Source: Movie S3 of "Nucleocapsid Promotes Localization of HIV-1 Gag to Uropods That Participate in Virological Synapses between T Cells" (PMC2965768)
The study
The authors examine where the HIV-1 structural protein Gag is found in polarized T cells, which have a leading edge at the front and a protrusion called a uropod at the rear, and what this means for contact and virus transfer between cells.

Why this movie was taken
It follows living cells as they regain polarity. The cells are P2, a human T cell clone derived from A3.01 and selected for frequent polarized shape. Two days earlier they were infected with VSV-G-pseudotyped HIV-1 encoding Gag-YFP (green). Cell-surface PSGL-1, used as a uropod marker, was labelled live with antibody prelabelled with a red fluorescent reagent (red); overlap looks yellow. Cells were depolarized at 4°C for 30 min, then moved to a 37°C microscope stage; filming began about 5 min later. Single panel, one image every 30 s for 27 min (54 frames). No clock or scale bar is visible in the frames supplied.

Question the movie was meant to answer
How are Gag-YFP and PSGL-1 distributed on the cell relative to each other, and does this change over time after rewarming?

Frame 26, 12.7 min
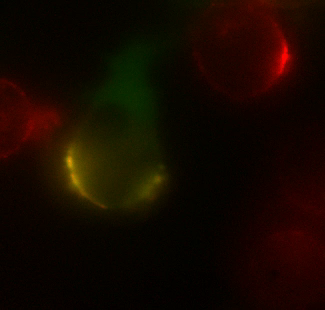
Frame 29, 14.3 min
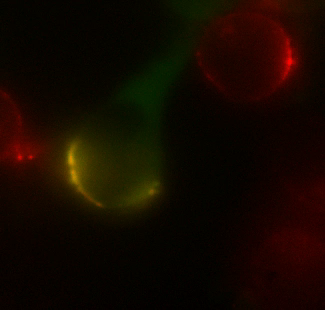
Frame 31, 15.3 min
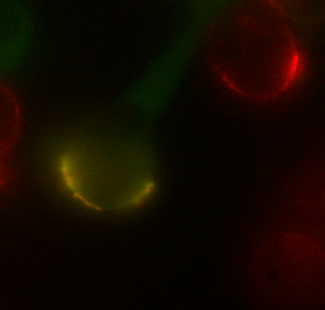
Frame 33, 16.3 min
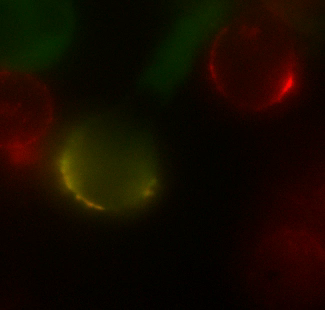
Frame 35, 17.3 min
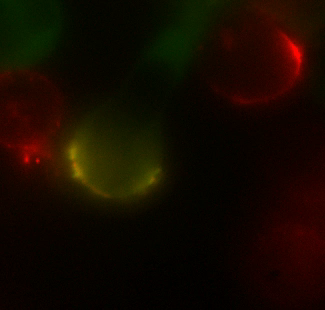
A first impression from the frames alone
The rear assembles last: front and nucleus go forward first, then the shared Gag/PSGL-1 domains close into one cap just before the rear moves. Seen: the Gag-filled front is clear by 5.6 min and the Gag-poor area, probably the nucleus, is behind it by about 12 min. The two marker-rich domains stay separate until about 20 min, become one compact cap by about 22.9 min, and the rear starts to advance at 23.4 min. Established: actomyosin contraction and rearward cortical flow gather membrane proteins at the T cell rear. Inference: closing the rear cortex into one pole may be the step that converts a protruding but stationary cell into a moving one, and nuclear passage may have to come first. The order is unusually clear here, but it is one cell and one focal plane, and out-of-plane links between patches are possible.

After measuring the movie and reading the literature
Rear cap closes late; not shown as trigger
In the one cell filmed with both labels, the front extended first and the rear patches of HIV Gag joined into one cap just before its fastest move, but its rear had already advanced while the patches were apart, and in the one other repolarizing cell filmed the patches gathered about eight minutes before the rear left.

What is missing comes first: no 3D data, no nuclear or myosin label and no timed inhibition exist here, so neither a trigger role for patch closure nor a need for nuclear passage can be tested. The one test available, whether the rear moves while patches are separate, went against the trigger.

In Movie S3, one infected T cell repolarizes after chilling. A Gag-filled, PSGL-1-poor front is clear by 5.6 min, and a Gag-poor area, probably the nucleus, sits behind it by about 12 min, entering the neck at about 16-18 min. The right rear domain slides towards the left one, and the gap between them fills from 34% to 99% of the right-patch peak between frames 28 and 44, with one fall-back at frame 40. One cap exists by 22.9 min, and sustained rear travel begins at 23.4-23.9 min. So the late order is real in this cell.

But the rear was not stationary before. It advanced about 22 px in frames 15-27, slipped back about 6, and jumped again by frame 35, a net gain of over a quarter of the body width, before closure. A neighbour shifted no more than 4 px, and an injected shift was recovered exactly. Rounding or rolling may contribute.

Of two repolarizing infected cells, one shows closure right before travel. In the other, S4, patches gather into a dominant though not perfectly single pole by frames 12-16, yet the trailing edge leaves only at frame 34, eight to nine minutes later. An uninfected neighbour in S3 held one compact PSGL-1 arc for about 7 min without leaving, and the arc then broadened. S1 and S2 show cells already polarized and cannot test the order.

Two measurements weaken any joining claim: rim sharpness changes in frames 31-42, and in-plane cap signal rises four-fold with total green constant. A domain turning into the focal plane may explain part of it.

The source paper reports and pictures the coalescence in this same cell, Fig 6F. Published evidence on mechanism is mixed: PSGL-1 capping survives myosin II or Rho-kinase inhibition while the contracted tail is lost (PMC3131241), but ML7 disperses Gag and rounds the cells (Fig 5B). In neutrophils, caps precede the uropod (PMC2671458).

My view: ordinary repolarization with gradual rearward gathering. What remains new is a timeline from one cell. Seen: the late closure and the fast travel after it. Not shown: cause, mechanism, generality.

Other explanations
(1) First reader: closure into one pole converts a stationary cell to a moving one, after nuclear passage. For: closed at 21.9-22.9 min, travel from 23.4-23.9 min; Gag-poor area in the neck by 16-18 min; ML7 links myosin, shape and Gag gathering. Against: 1 of 1 S3 cell moved its rear before closure; S4 lag 8-9 min; neighbour with a single arc stayed; nuclear need untested. 0.07. 
(2) Geometry or focus: one curved domain or ring, cut by the focal plane, turns into view. For: four-fold in-plane gain with constant total, sharpness changes in frames 31-42, right-hand domain fades by frame 6 and signal reappears lower right by about frames 15-26. Against: the right domain slides continuously relative to the left in both channels over frames 37-46. 0.18 as the main account of the joining; partial contribution likely. It cannot be excluded without z-stacks. 
(3) Uniform stage drift explains the early rear advance. Against: speck-masked neighbour match with positive control. For: the upper-right neighbour shifted upward in a partly similar way (noisy circle fits) and the left cell also moved, but they do not move as one. 0.03.

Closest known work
Nearest: PMC2965768 (source, opened): the same cell and the same coalescence; left as new is only the clock of closure against front and rear motion, in one cell. PMC3131241 (opened): T lymphoblasts; caps mark the probable uropod site, and ROCK/myosin II inhibition spares capping but not tail contraction; no live timing of patch joining against rear advance in the passages read. PMC2671458 (opened): neutrophils; flotillin caps precede the uropod and match PSGL-1, while CD43 and P-ERM caps come only with a fully formed uropod; fixed time points. PMC5863766 (opened): Dictyostelium; front first to attractant, rear first from repellent; no membrane domains. PMC4328143 (opened): zebrafish progenitors; contractility and rearward cortical flow set amoeboid polarity; no uropod patches.

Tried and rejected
First drift match included a fixed dark speck that could pin the result; redone with it masked plus an injected shift. Lower-right centroid, upper-right circle fits and lower-right top edge were noisy. Upper-right bright-pixel count was too noisy, with some maxima at the crop border, so that cell was judged by eye only. Automatic cap-component counts flicker with threshold. Circle fits after frame 51 failed. S4 edge peak counts still rise to 2-4 in later frames, so its pole is dominant but not perfectly single. Right-patch peak search stops at 75 deg, so ratios after frame 44 are not meaningful. Searches for nucleus-before-rear order in T cells gave no direct match.

